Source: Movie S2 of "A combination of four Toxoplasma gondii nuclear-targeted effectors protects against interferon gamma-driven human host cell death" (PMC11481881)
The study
The authors infect cultured host cells with tachyzoites lacking MYR1, part of the translocon that exports parasite dense granule proteins beyond the vacuole membrane. They add IFNγ after infection and follow the fate of parasites and host cells.

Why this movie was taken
It is the IFNγ-treated condition of a live-imaging set that also includes untreated cells and cells given Compound 1, an egress inhibitor (not used here). Human foreskin fibroblasts (HFFs) were infected for 4 h with RH Δmyr1-mCherry parasites (red), then given IFNγ (100 U/mL). SYTOX green in the medium labels nuclei of host cells whose membranes have lost integrity (green). Brightfield is grey. Single panel, widefield, 10x objective, one frame every 10 min; the printed clock runs from 5:00 to 48:10 h, with imaging starting 5 h after infection. The scale bar length is not stated for the movie. Treatment is known from the caption, not from a label in the frames.

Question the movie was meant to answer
How do the parasites and their host cells fare over time after IFNγ is added, and how do changes in the red and green signals relate in time?

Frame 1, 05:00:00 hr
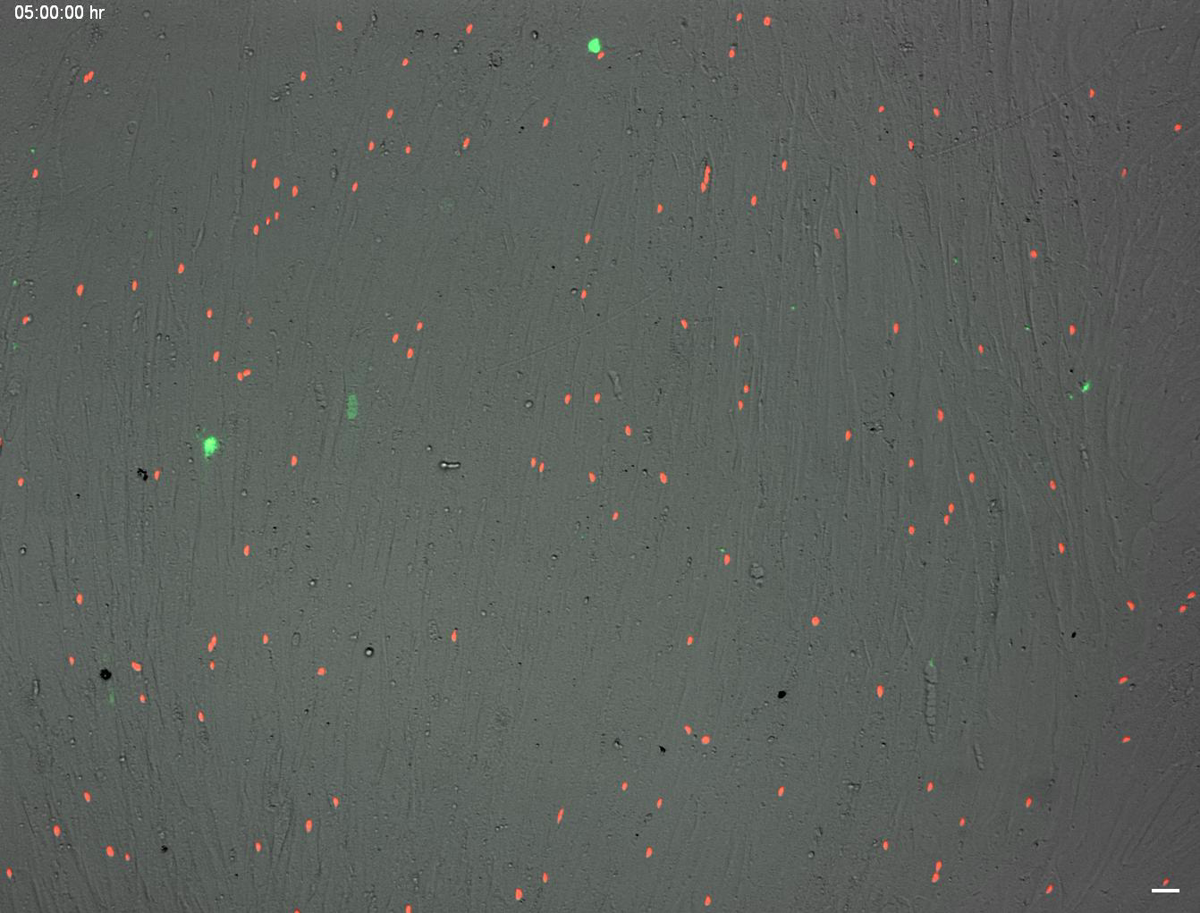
The system is a confluent sheet of human fibroblasts, flat, elongated and aligned, carrying *Toxoplasma* tachyzoites. A tachyzoite actively invades and lives in a parasitophorous vacuole, where it divides by twos until the parasites egress, rupturing the host cell. Normally the MYR1 translocon passes dense granule effectors across the vacuole membrane into the host; one of them, TgIST, is known to reach the nucleus and block STAT1-driven transcription. These Δmyr1 parasites cannot export such proteins, so IFNγ, added about an hour ago, should meet a host free to switch on its defence genes. The movie asks whether parasites then grow, die or leave, and whether host lysis precedes or follows.

Infection is now early and sparse. About a hundred small, compact mCherry bodies are scattered over the sheet, most probably vacuoles with one or two parasites, although this magnification cannot count them or prove each is intracellular. The fibroblasts look spread and intact, and nearly all exclude SYTOX. Two bright, compact SYTOX bodies, a fainter oval nucleus and some specks mark a few cells or remnants that had already lost membrane integrity. Most have no parasite beside them, so they probably reflect background death, the baseline for later loss.

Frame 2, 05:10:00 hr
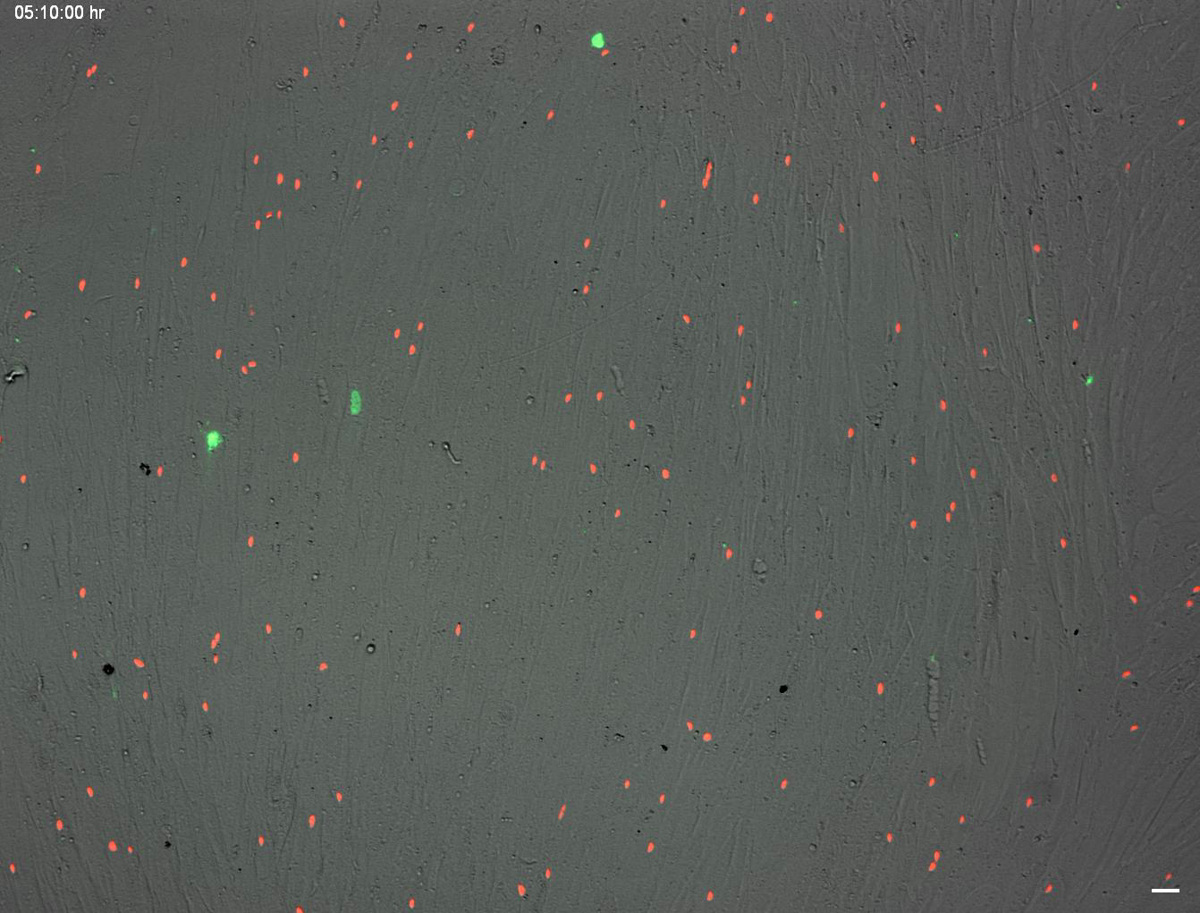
One fibroblast is probably still dying: its oval nucleus, faint ten minutes ago, now stains more strongly with SYTOX and shows internal texture. That fits a recent loss of membrane integrity, with dye still entering and binding DNA, so this death is newer than I implied before, although slightly sharper focus could account for part of the gain. The nucleus keeps its oval outline and has no mCherry body beside it, so neither egress nor a resident vacuole is an evident cause.

The infection itself is essentially unchanged. The mCherry bodies remain small and similar in number, and nearly all hold their places relative to one another, as expected of parasites settled in vacuoles. Tachyzoites typically need several hours per division, so ten minutes should show no growth. IFNγ-driven STAT1 signalling is probably under way in the fibroblasts, but defence proteins take hours to build up, and neither marker reports them.

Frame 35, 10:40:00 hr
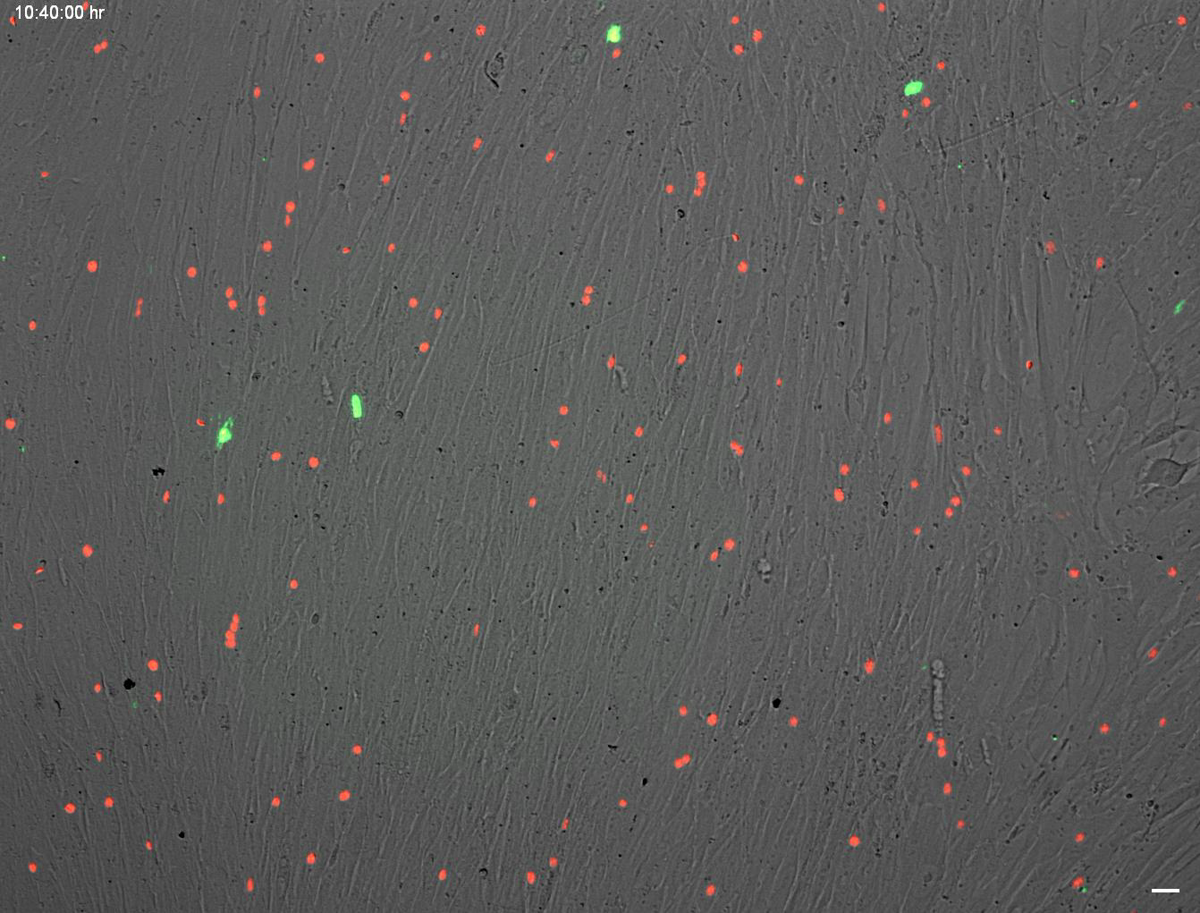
The parasites are still establishing themselves and probably starting to divide, while IFNγ, present for over six hours, has not visibly cleared them. About a hundred mCherry bodies remain, many now rounder and somewhat larger than the earlier slim ovals. This fits vacuoles going from one tachyzoite to two or so, although changed focus may add to the rounding. They also shift relative to one another, probably carried by moving fibroblasts and organelle traffic; several have drawn into a tight cluster, perhaps in one host cell.

Host lysis remains rare. The oval nucleus brightened further by about 6:00 and then narrowed, so its death was real and its chromatin has probably condensed. One more nucleus took up SYTOX by 6:00 and then compacted. mCherry bodies lie near it and persist without dispersing, so egress is not evident, but whether that cell was infected is unclear. Two deaths this early do not yet establish an IFNγ response.

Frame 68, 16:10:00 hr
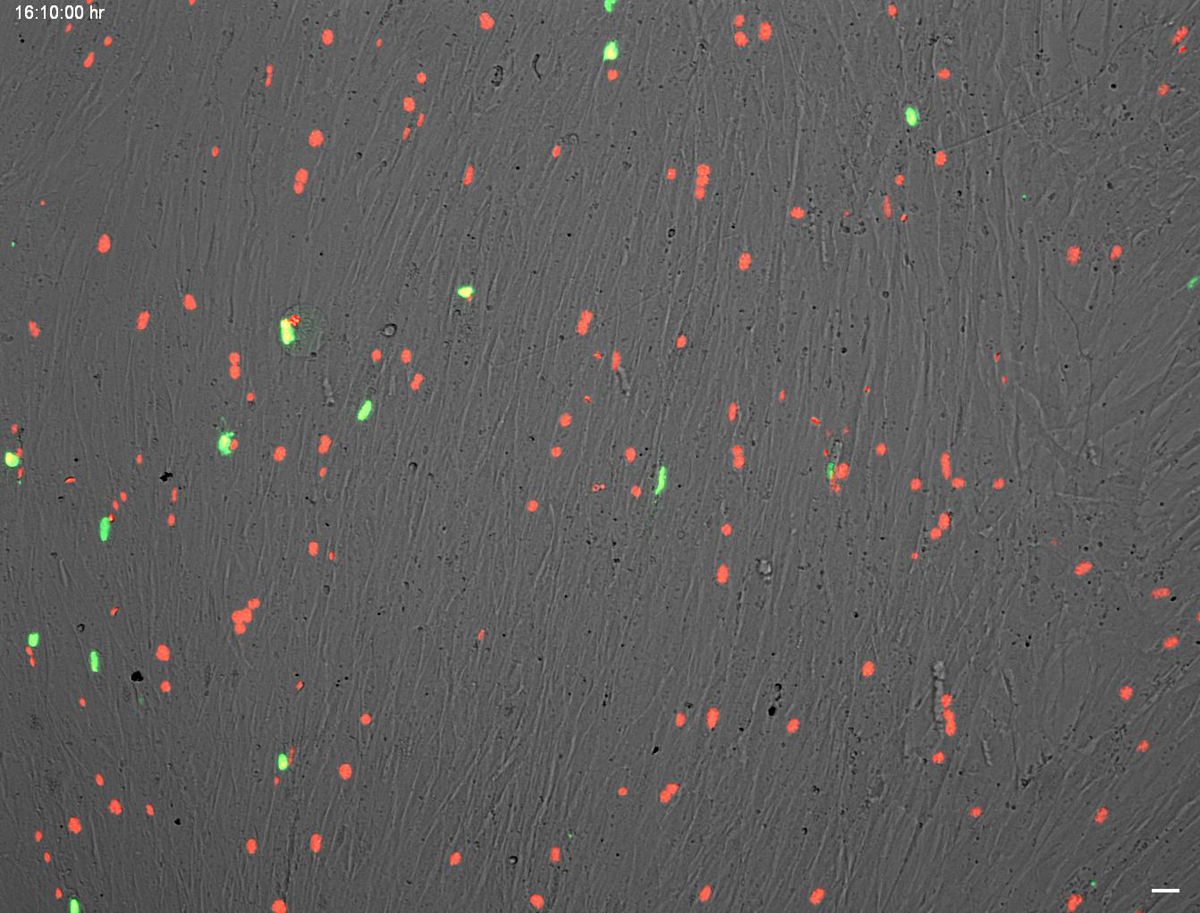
Host lysis is now accelerating, and it is falling on infected cells. About ten more fibroblast nuclei have taken up SYTOX, around half of them only after about 15:20, and most have small mCherry bodies close by.

Two routes are visible. In several cells the vacuole opens first: one compact at 15:20 had split into separate parasites at 15:30 with no stained nucleus, and a nucleus among them was faint at 15:40 and bright ten minutes later. Another, compact at 15:50, was down to separate parasites at 16:00 as a nucleus beside it began to stain. This fits egress that ruptures the host. One cell behaved differently. By 14:20 it had darkened and contracted and its nucleus was faintly stained while its mCherry bodies were still separate and rounded; by 14:40 the nucleus was clearly stained beside ragged mCherry, and a membrane balloon had swollen by 15:00, as in lytic death. There host failure seems to come first.

Most other vacuoles persist and have enlarged, many becoming lobed, which fits continued division. Slim, single mCherry bodies that change place between frames are probably free, motile tachyzoites. RH vacuoles usually rupture their host a day or more later, so these losses look premature. IFNγ-driven egress is plausible; so is necroptosis, which exported TgIST and TgNSM normally restrain in these fibroblasts (PMC10128063) and which nothing here reports.

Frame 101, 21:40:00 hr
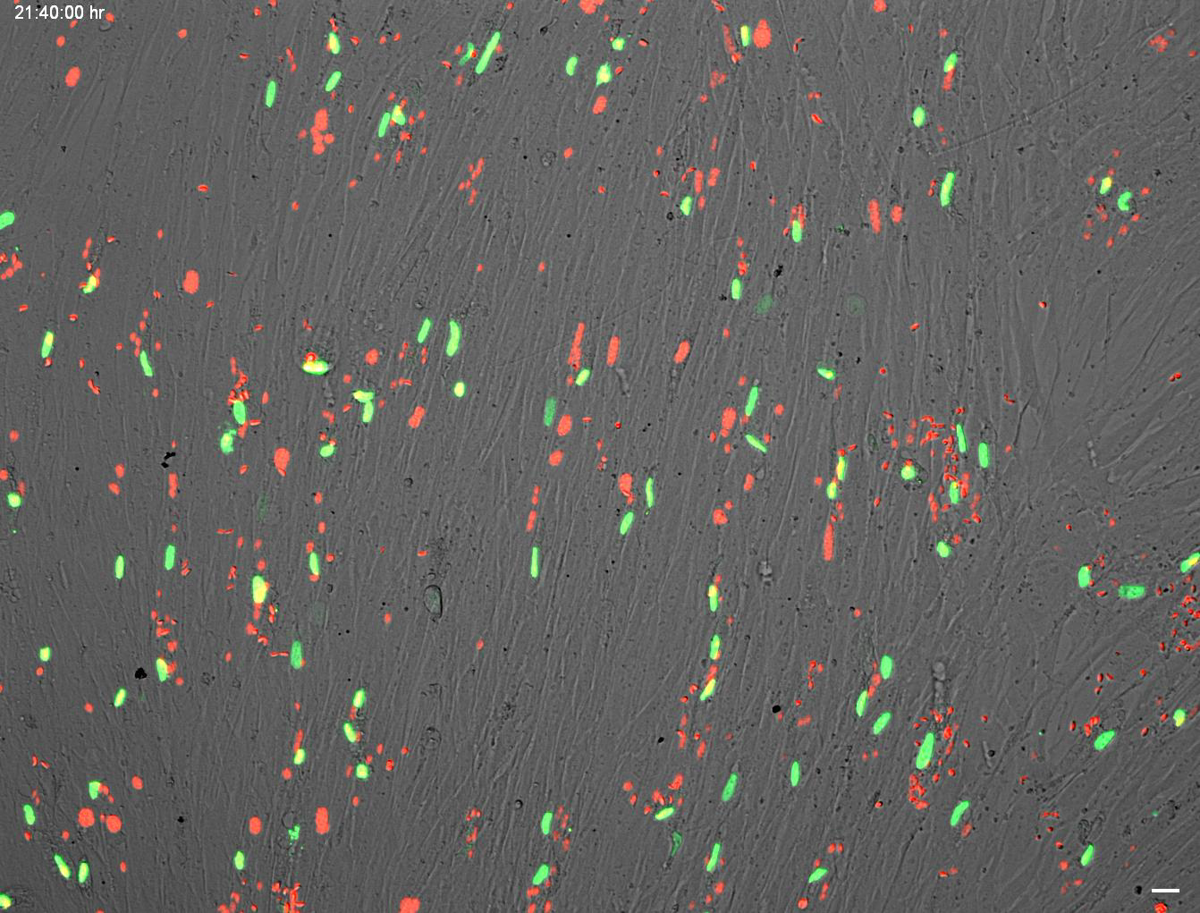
The parasites are leaving their vacuoles, and host fibroblasts lose membrane integrity within minutes: SYTOX-positive nuclei rise from about 15 to over ninety, mostly among scattered slim mCherry bodies. One lobed cluster was compact at 18:00; at 18:10 it had broken into separate parasites with barely a trace of SYTOX, and a bright nucleus stood beside them by 18:30. Two rounded vacuoles lying together, intact at 20:40, had scattered at 20:50 beside a faint nucleus that was bright by 21:10. Most openings in this stretch keep that order: the parasites separate within one ten-minute interval, and SYTOX appears in the same frame or ten to twenty minutes later. Egress by motile tachyzoites that rupture the cell fits best, though SYTOX needs time to fill a nucleus.

The order is not universal. Toward the lower left of the sheet, a nucleus was staining by 20:10 beside vacuoles collapsing into a clump, and those parasites spread apart only at 20:40, so host failure can also come first.

The released bodies keep their mCherry and spread outward. Single parasites now lie well away from stained nuclei, suggesting reinvasion of neighbours. Some vacuoles remain intact and larger, so timing varies between cells, while much of the fibroblast sheet still excludes SYTOX.

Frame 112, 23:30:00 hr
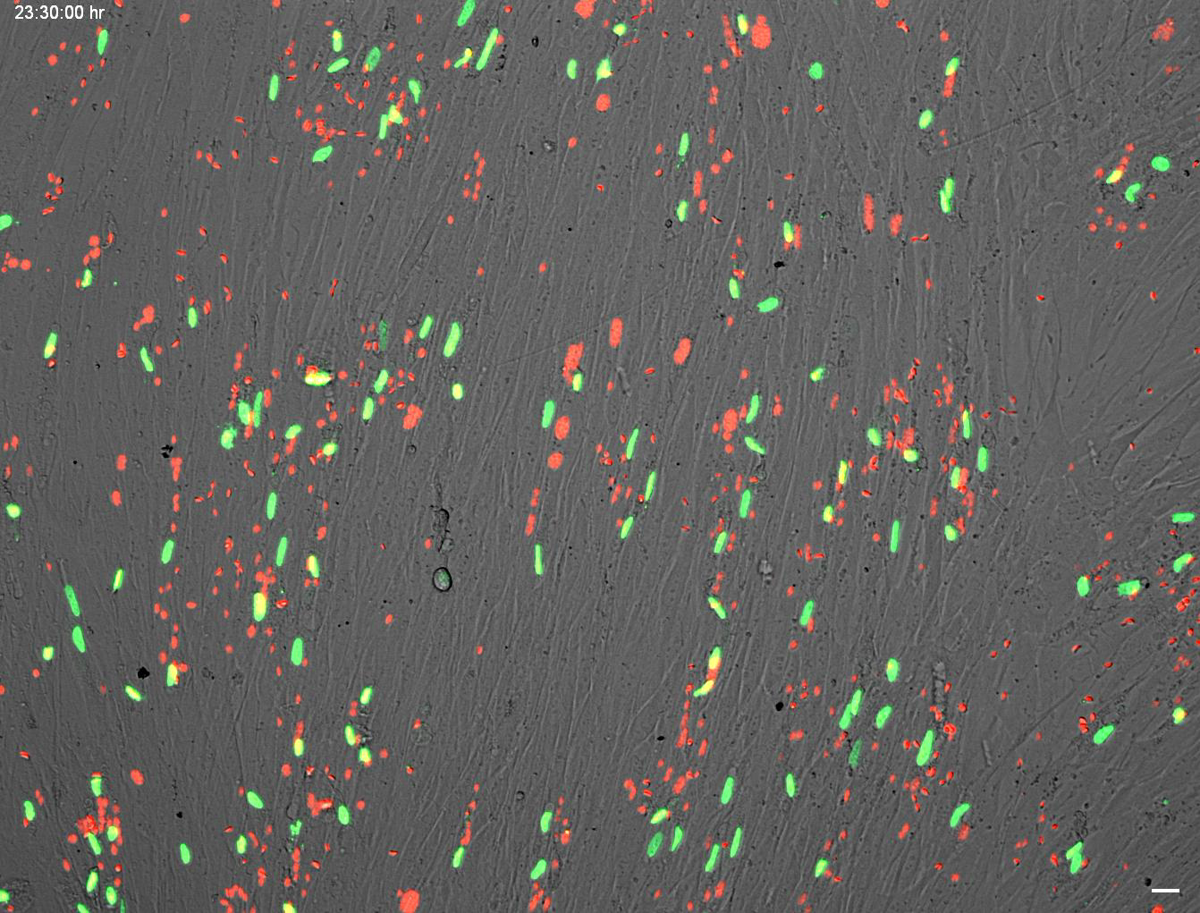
Egress and host lysis continue together, with SYTOX-positive nuclei rising from over ninety to about 130. Three rounded vacuoles, all compact at 22:00, had broken into separate parasites at 22:10. For each, a bright or partly stained nucleus appeared beside the parasites only at 22:20, or was just becoming visible at 22:10 and brightened afterwards, so the vacuole opened before or with detectable host failure. A long vacuole persisted until 22:50, then broke up by 23:10 as a nucleus farther along the same axis began staining. Motile parasites rupturing the cell would fit this. Host membrane failure just below detection could still trigger egress, since low potassium is a known egress cue.

Not every death fits. One nucleus brightened while the vacuole beside it stayed compact, and a few fibroblasts stained with little or no mCherry nearby. These may be neighbours wounded or invaded by released tachyzoites, or bystanders dying independently. Released parasites keep their mCherry, but whether they remain viable is unknown. Large vacuoles are now few, so the first round of growth is running out.

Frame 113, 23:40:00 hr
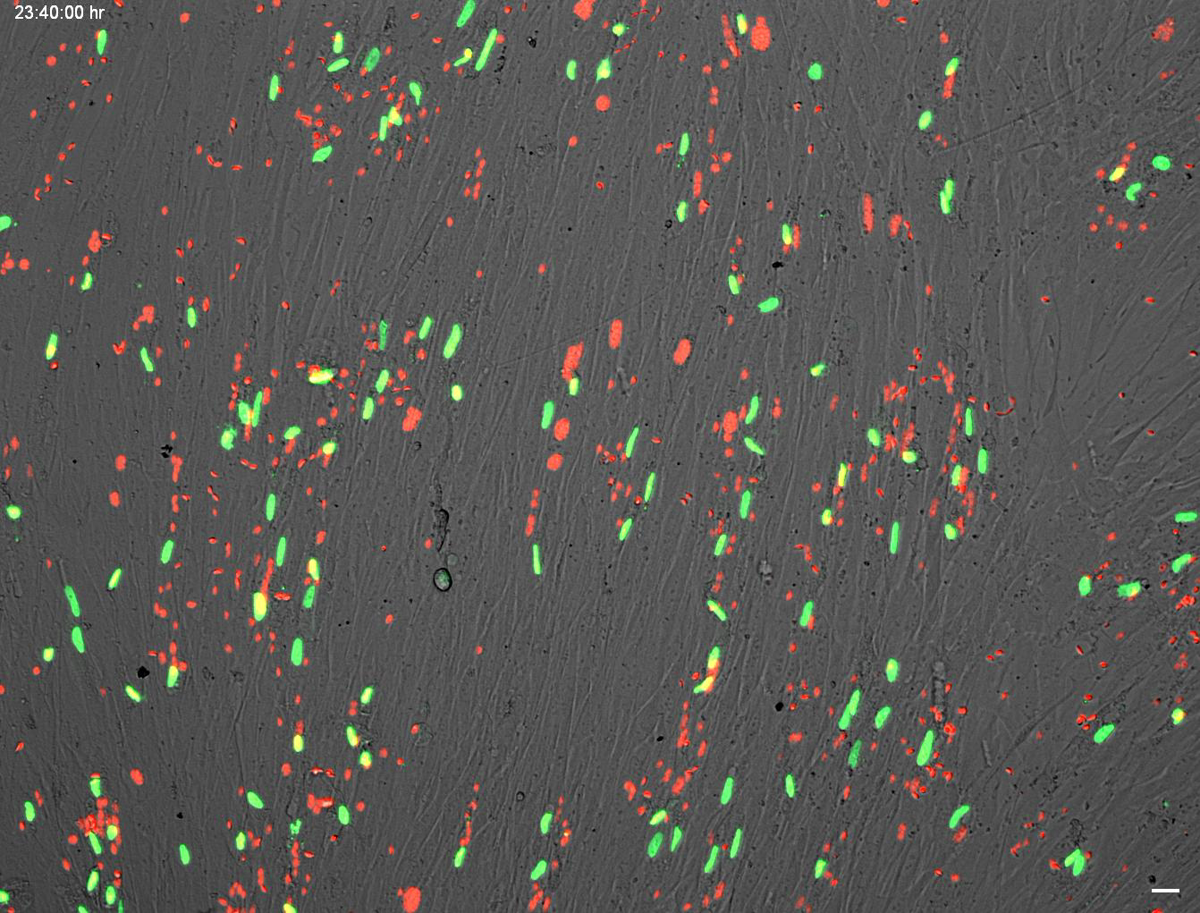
Egress and host lysis continue, one cell at a time. One fibroblast nucleus, unstained ten minutes ago, is now strongly SYTOX-positive beside a nucleus that had already stained and a few mCherry bodies, so permeabilisation can reach clear staining within one interval. Two nuclei that were faint at 23:30 brightened more gradually, perhaps because dye enters through smaller membrane lesions. The staining delay therefore varies between cells and limits how finely the order of events can be read.

Elsewhere, two small groups of parasites loosened into slimmer, separated bodies with no stained nucleus beside them. This fits egress ahead of detectable host lysis, although these may instead be parasites already released and gliding. Their changed positions and orientations suggest at least some remain motile, which favours living parasites over inert debris, though drift could contribute.

Several large vacuoles stayed compact, including some next to stained nuclei, so a neighbour's death does not immediately trigger their egress.

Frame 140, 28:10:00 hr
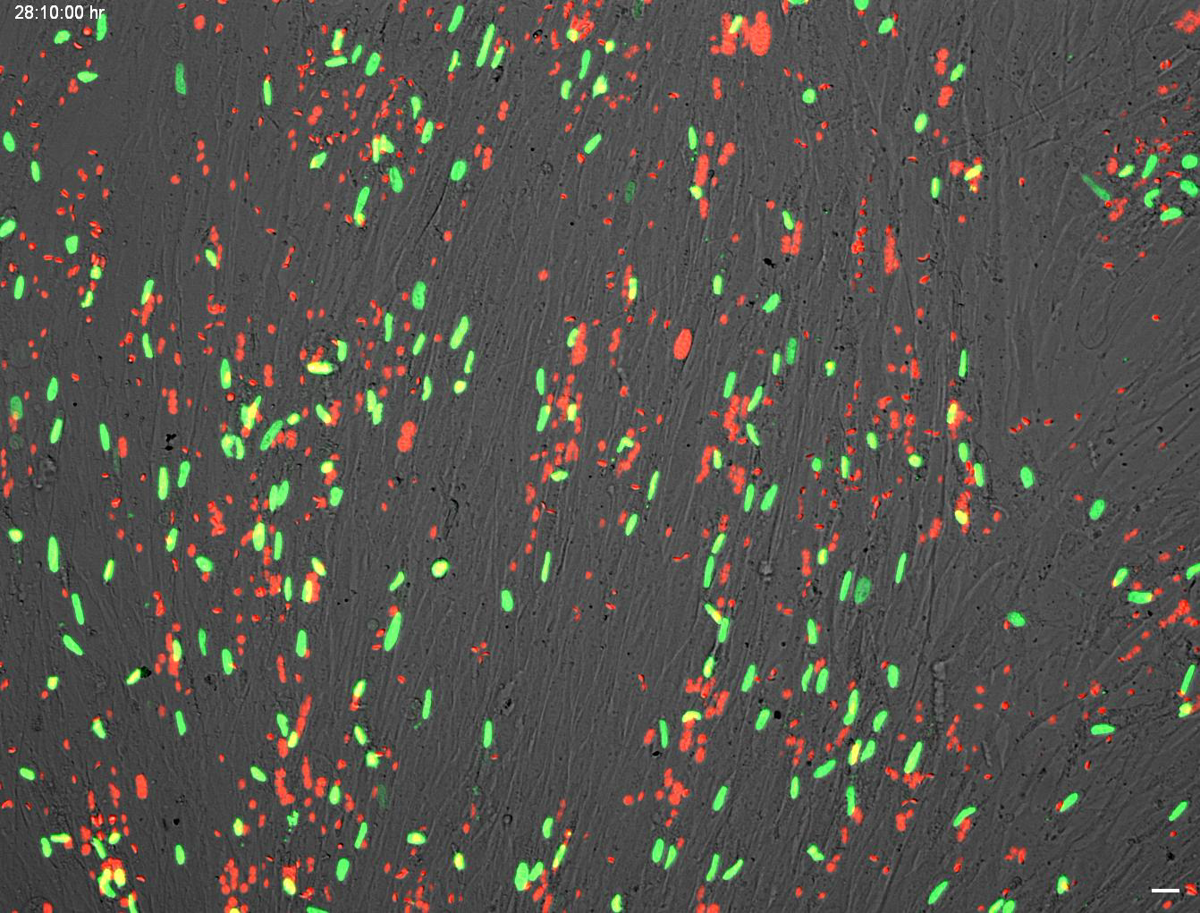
The infection is moving into a second round of host cells while lysis continues: SYTOX-positive nuclei rise from about 130 to about 220, roughly twenty an hour, and mCherry bodies multiply and spread along the fibroblast axis. Many are now plump single or paired bodies in rows rather than slim, scattered ones, which fits reinvasion and renewed division, so at least some released parasites are probably viable.

Remaining first-round vacuoles open at different times. Two neighbours, both intact at 24:30, burst in the same ten minutes: by 24:40 both had dispersed, and one nucleus between them was just taking up SYTOX and was bright by 24:50. They probably shared one host, so parasites in separate vacuoles of a cell can leave together. One large vacuole stayed compact throughout. Several nuclei began as broad, faint ovals and became brighter and narrower, probably as dye entered and chromatin condensed. One did so from about 25:50 beside a vacuole whose parasites stayed grouped, so permeabilisation does not always require visible egress.

Parasite-poor areas of the sheet contain few stained nuclei. That argues against IFNγ alone killing fibroblasts, but invasion damage, egress and infection-triggered host death all remain possible.

